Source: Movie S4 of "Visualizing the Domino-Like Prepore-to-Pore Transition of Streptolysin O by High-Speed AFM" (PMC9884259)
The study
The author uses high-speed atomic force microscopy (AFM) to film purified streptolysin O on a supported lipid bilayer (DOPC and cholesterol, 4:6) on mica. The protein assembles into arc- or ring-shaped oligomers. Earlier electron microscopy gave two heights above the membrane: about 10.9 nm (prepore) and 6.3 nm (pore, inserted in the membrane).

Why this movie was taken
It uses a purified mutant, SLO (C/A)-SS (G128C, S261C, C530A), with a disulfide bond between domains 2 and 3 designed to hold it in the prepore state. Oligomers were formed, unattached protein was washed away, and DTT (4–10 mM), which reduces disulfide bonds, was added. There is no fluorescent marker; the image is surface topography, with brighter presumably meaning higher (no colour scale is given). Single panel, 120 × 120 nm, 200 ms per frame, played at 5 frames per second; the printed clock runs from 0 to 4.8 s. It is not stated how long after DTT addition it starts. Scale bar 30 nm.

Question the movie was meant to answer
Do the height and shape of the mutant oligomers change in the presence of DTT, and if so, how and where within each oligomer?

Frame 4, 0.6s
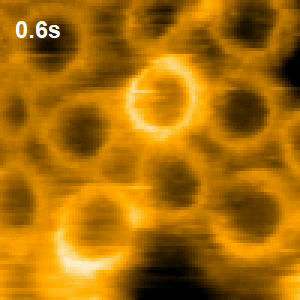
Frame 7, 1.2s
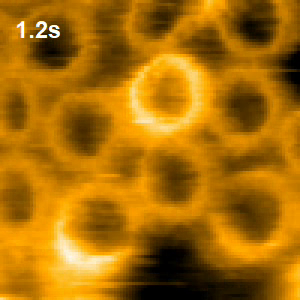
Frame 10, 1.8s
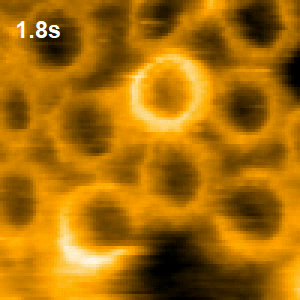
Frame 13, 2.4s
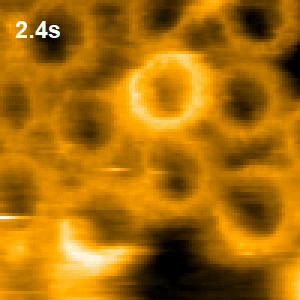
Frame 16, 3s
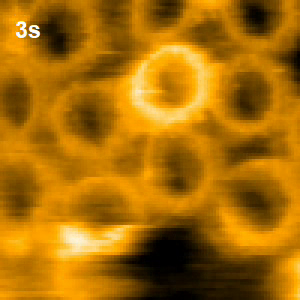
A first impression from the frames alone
Long-lived hybrid: a tall crescent outlasts the fast collapse of its own ring by over 4 s. Seen: most of the ring lowers by 0.6-0.8 s, yet the crescent core is tall in every later frame to 4.8 s, with only a small probable loss at its left arm from about 2.4-2.6 s. The boundary between upright and lowered subunits is therefore stable over many frames. Inference: lowered neighbours do not promptly pull the rest down, so these subunits face their own barrier, such as unreduced disulfides, local support or contact with neighbouring material. It shows that prepore-like and pore-like stretches can coexist in one oligomer, though DTT dependence is not tested here.

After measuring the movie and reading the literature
Part of a toxin ring stays tall
When one streptolysin O ring drops into the membrane, one side still looks tall more than four seconds later, but that tall piece shrinks, flickers, shifts and touches raised debris, so it is not clearly a stable half-converted ring.

First, what could not be tested: no DTT dose series, no matched disulfide-free control and no calibrated height exist here, so any cause for the stall is untested. The long dwell is seen in one ring of the two that convert in this movie, and in none of five other movies, which are mostly too short to show it.

A streptolysin O ring stands about 11 nm tall before insertion and about 7 nm after. The lower-left ring is cut at 0.2 s and most of it sinks by 0.8 s. The first reader noticed that a crescent stayed tall and took it as a stable hybrid of upright and inserted subunits.

The persistence is real. With drift removed, the ring's upper rim stays at green values of 133-153, while the south-west rim is 217-247 in all frames against 224 at frame 1. By the paper's heights that is prepore height or slightly more. The lower part of the field looked raised even on the intact ring (231 against 208), but that offset is too small to create the crescent.

The stability is not. The crescent loses its western arm near 2.4 s, its extent falls from 140-195 to 70-175 degrees, and its sectors flicker. From frame 14 it lies on average 2-3 nm nearer the ring centre, with a return around 3.6 s, although early and late ranges overlap. Its edge is cut along scan lines, and raised streaky material lies beside and below it. A stalled stretch is likeliest; a broken tall fragment, or debris on the rim, is a serious rival.

Mixed rings are not special to this experiment. Three of five other movies show a tall segment beside a lowered one, lasting under 1 s in wild type and at least 2.2 s in one mixed-protein ring. Fig 2c shows a wild-type gradient standing still from 0.4 to 0.8 s. Fig 4 counts partial rings and the text calls them rare. Fig 3a prints the surviving crescent without comment. All mutant rings were in the pore state by 10 min, so any arrest is temporary. In listeriolysin O a perimeter remaining in the prepore state is also described.

This is one longer-lived, undiscussed example of a known partial state, beside confounding material. It does not show a subunit-specific barrier. Dwell times from many isolated partial rings, with and without the disulfide, would decide it.

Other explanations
R1 (about 25%): a tall fragment broke from the cut ring and lies, mobile, against the lowered arc. For: apparent 2-4 nm shifts relative to two references, with a return in frames 19-20; the paper reports cutting in 47 of 111 rings. Against: in frames 7-13 the crescent is smooth and contiguous with the rim; the position ranges overlap. R2 (about 15%): neighbouring raised material stacked on the rim makes part or all of the late crescent. For: elevated streaky neighbour left and below, high streaks in frames 22-24, crescent slightly taller than the intact rim; S3 and S5 show such material. Against: frame-to-frame continuity from the ring. R3 (about 5%): row levelling or feedback beside the deep pit. For: about +20 units on the lower side even when intact. Against: the crescent-to-upper-rim difference is about 95 units.

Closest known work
Nearest: PMC9884259 (opened, source): coexistence of tall and low stretches, stationary gradients and a partial class are reported. Left as new: one undiscussed survivor of over 4 s under DTT, in a panel the author printed. PMC4841516 (opened, passages; listeriolysin O HS-AFM): prepores persist up to minutes, insertion completes within seconds, and a perimeter edged by LLO remaining in the prepore state does not propagate membrane damage; different toxin, no disulfide lock found in the passages read. PMC4381977 (opened, passages; suilysin AFM with DTT): locked prepores start converting in under a minute, mixing WT with locked protein implies concerted conversion; no sub-ring dwell in the passages read. PMC4714976 (opened, passages; PFO G57C-S190C): DTT converts the trapped prepore; whole-complex compression; no partial-ring dwell in the passages read. PMC5133593 (opened, passages; intermedilysin): locked prepore heights only. PMC9457685 and PMC11940705 seen in search only, not opened.

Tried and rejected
Global phase correlation for drift was replaced with three tracked rings because it was pulled by the changing rings. A ridge fit on the lower-right, upper-left and centre pore rings was off-centre; those values are not used. A two-segment colour map was not supported by the smooth histogram. Row levelling was assessed and is too small. Peak-row readings for frames 23-24 picked up the bottom streak (y 299-305) and were dropped for template tracking. Frames 1-3 in the polar map are off-centre because the ring moved; crest values for frame 1 come from the fitted ring. Ring 2's 'fully low' reading was rejected as a sampling miss. My earlier 1-3 px noise figure for tracking was too optimistic: frames 5 and 6 alone give +6 and -4 px.

